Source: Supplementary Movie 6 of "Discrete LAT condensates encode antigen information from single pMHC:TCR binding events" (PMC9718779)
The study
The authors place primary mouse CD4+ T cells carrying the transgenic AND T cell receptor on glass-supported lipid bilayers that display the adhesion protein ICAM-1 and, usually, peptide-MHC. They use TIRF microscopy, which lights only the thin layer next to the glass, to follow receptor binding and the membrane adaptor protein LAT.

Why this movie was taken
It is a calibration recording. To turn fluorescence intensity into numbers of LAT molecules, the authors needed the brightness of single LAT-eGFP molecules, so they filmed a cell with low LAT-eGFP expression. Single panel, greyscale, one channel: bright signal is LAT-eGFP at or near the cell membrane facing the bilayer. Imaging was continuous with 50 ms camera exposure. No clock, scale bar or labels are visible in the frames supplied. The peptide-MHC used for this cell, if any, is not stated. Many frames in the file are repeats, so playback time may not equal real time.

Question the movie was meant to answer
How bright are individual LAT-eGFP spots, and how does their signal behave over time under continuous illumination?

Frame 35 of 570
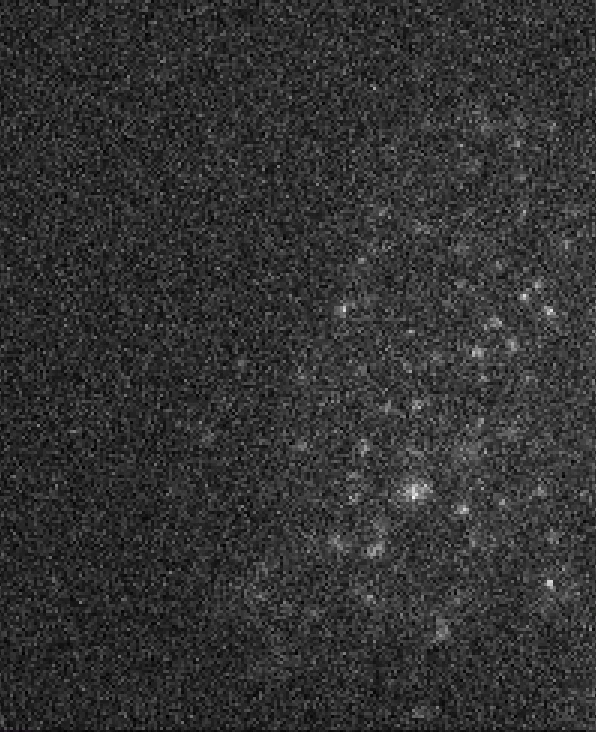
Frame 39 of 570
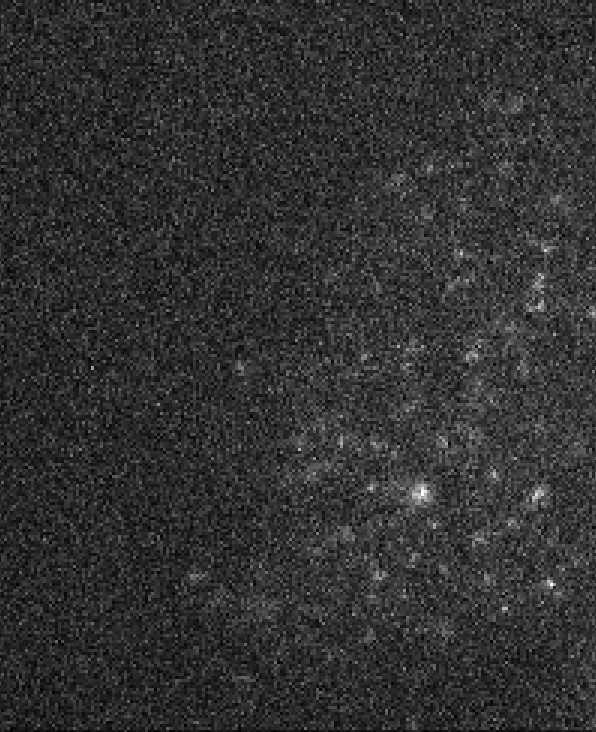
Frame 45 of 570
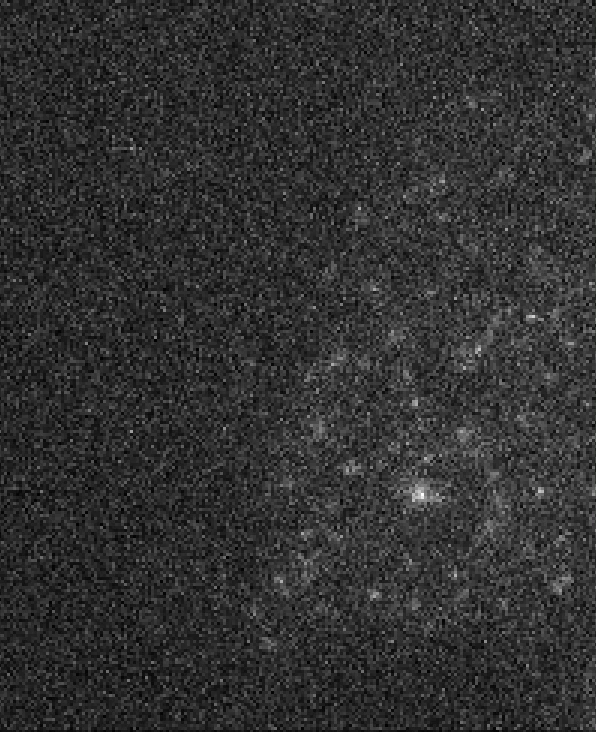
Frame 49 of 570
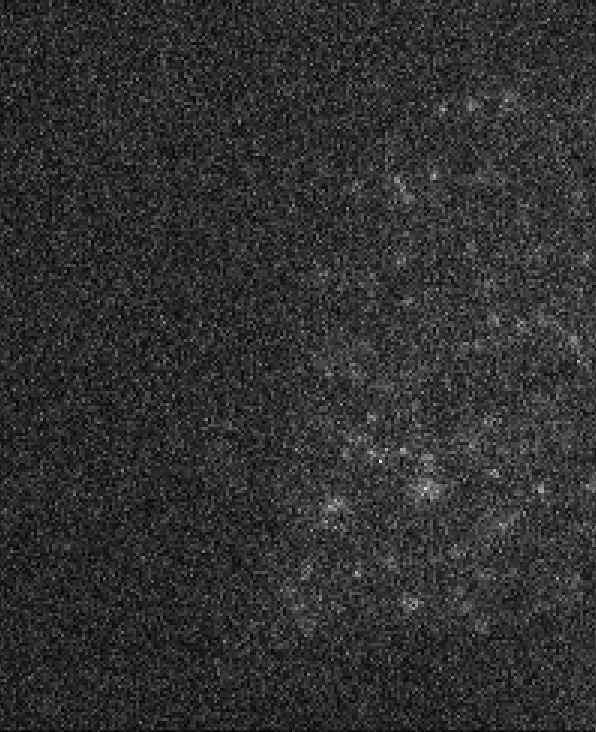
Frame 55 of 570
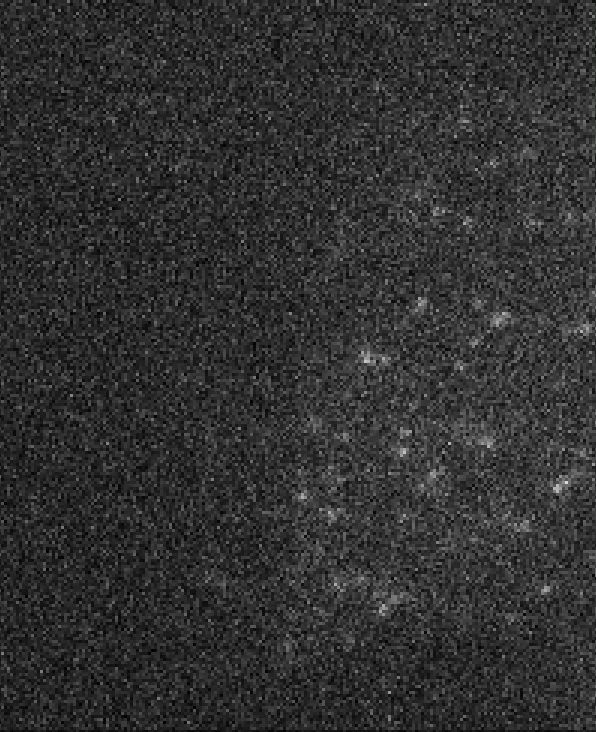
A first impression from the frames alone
The mid-contact LAT focus, the later broad patch and the deep patch may be one compartment travelling inward. Seen: the focus near frames 30-55 already creeps deeper. The broad patch of frames 85-193 starts close to where the focus fades, and the deep patch at 252-267 lies further along nearly the same line. Estimated by eye from the contact sheets, the path covers about a quarter of the field width, with a slight rise toward the upper contact and no obvious jump. The notes treated these as two or three objects. The deep punctum stays almost fixed at 101-149 while the patch moves, and the upper outer margin extends the opposite way, so stage drift is a poor explanation. Inference: one slow structure could change from compact to broad as it approaches and leaves the TIRF layer. Candidates are an endosomal or pericentrosomal LAT pool, or a close-contact zone carried by moving cortex. T cells are known from other work to hold LAT on intracellular vesicles. Links at 55-85 and 205-237 are weak because the signal there is faint and crowded.

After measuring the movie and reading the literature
A LAT patch drifts inward, fading and rebrightening
In one T cell filmed to measure single-molecule brightness, a bright spot of the signalling protein LAT and two later broad patches lie on one inward path, fading and brightening again twice, but whether they are one object or a merger of neighbours could not be settled.

What could not be tested comes first. This is one cell and one colour, so identity across the two fades and the cause of the motion are unproven. The reader suspected that a compact LAT focus, a later broad patch and a deep patch are one thing moving inward.

The path is seen. After removing repeats and re-encodings, 99 distinct images remain. A position-time plot shows one diagonal band, and a tracker, seeded or not, follows it from (412,488) at frame 28 to (548,416) at frame 276. In 0 of 58 shuffles of image blocks was a straight path as good. Signal lies on the interpolated path in both of the reader's weak links, though the end points were chosen from the data.

The path does not prove one object. Around frames 39-85 a second spot sits near (472,430) beside the focus, and the two join into a bar by frames 90-106. The broad patch may be a merger, which partly meets the reader's own refutation test. At the second fade, near frame 224, signal is at background level.

Brightness falls and recovers twice, roughly 9, 2, 8, 1 and 5 single-spot equivalents, while the cell bleaches. Bleaching alone cannot do this. Movement toward and away from the glass, exchange with fresh LAT, or gathering of neighbours could.

What moves it? In images 0-23 the surrounding lower-contact texture, with the patch masked, shifts at about the patch's velocity, while the lower edge retracts the same way. Later evidence goes the other way: the patch continues inward while the edge stalls, its distance to the edge ranging from 94 to 161 px, and the surrounding shift becomes inconsistent. Some puncta hold position, excluding stage drift. I lean slightly towards a patch carried by the cortex (0.45) over an intracellular compartment (0.30) or separate patches (0.20). Speed cannot decide, because the image interval and pixel size are uncertain.

The source paper uses this movie for the single-molecule brightness histogram, Supp. Fig. 2c, and I found no mention of the patch. It shows centripetal LAT condensates and LAT densities with or without VAMP7. Others report VAMP7 vesicles moving on microtubules and actin-linked radial movement of LAT condensates. The fading patch was seen in 0 of 4 other movies, sampled too slowly for a fair test; in Movies 3 and 5, 3 of 3 tracks each over 2 um went inward.

Verdict: an inward track in 1 of 1 cell, single identity unproven, endosomal reading undecided; a modest example of a known kind.

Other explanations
1. Intracellular LAT compartment (endosome or pericentrosomal pool) moving along and in and out of the TIRF layer, as the first reader proposed; 0.30. For: diffuse glow at frames 136-188, rebrightening despite bleaching, continued inward motion after the edge stalls, VAMP7/LAT vesicles known. Against: early co-motion of surrounding texture; no marker.
2. Two or three separate LAT patches linked only by chance or hand-over; 0.20. For: coexisting neighbour that fuses, second dip at background level. Against: 0 of 58 shuffles matched; signal on path in both gaps. A merger at frames 85-106 is likely under the other readings too.
3. pMHC-triggered LAT condensate; 0.04. For: condensates move centripetally (Fig. 1e). Against: only about 2-9 visible eGFP equivalents (unlabelled LAT unknown); ligand not stated.
4. Stage drift; 0.01. Several puncta hold position while the patch moves. Repeats and compression were controlled by using distinct images only.
Speed cannot decide. If images are 50 ms apart and a display pixel is 35-53 nm (inferred from spot width and camera-pixel size), speed is about 2-3 um/s. The edge would retract at least as fast, which seems too quick for a T cell contact, so the real interval may be longer.

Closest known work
Nearest, PMC9718779 (source, opened in passages): centripetal LAT condensates and LAT densities with or without VAMP7. Left as new: only that one dim patch in a low-expression cell fades and rebrightens on an inward path.
PMC5964120 (opened in passages): TIRF-SIM shows directed VAMP7 vesicle movement on microtubules at the activated surface; same kind of near-membrane moving structure, but with markers and in activated cells.
PMC6624021 (opened in passages): LAT condensates move radially with actin networks; same direction, but stimulated Jurkat cells at 5 s frames.
PMC12936205 (opened in passages): TCR microclusters move inward or outward at about 0.04 um/s in primary T cells.
PMC4361759 (opened in passages): T cell contact spots fluctuate about 67 nm in height within 1 s in TIRF, so height can change brightness; lateral motion there is minimal.
PMC7916135 and PMC6599081 (not opened, search entry only): LAT vesicle trafficking to the synapse.

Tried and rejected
Stage drift rejected from puncta that hold position. Repeats and re-encoded frames removed. The masked-texture analysis was repeated with tighter filtering and interior boxes; co-motion survived only for images 0-23 in the lower contact. A first reading that the patch keeps a constant distance from the edge was dropped: the distance ranges from 94 to 161 px. Half-width is about 10 px at frame 44 and 15-18 px at 136-183, but noisy elsewhere (19 px at 59, 12 px at 106), so compact-to-broad is only roughly supported. Estimating the frame interval from LAT diffusion was ambiguous and not used. 'Patch only' values for the upper contact are degenerate and ignored.

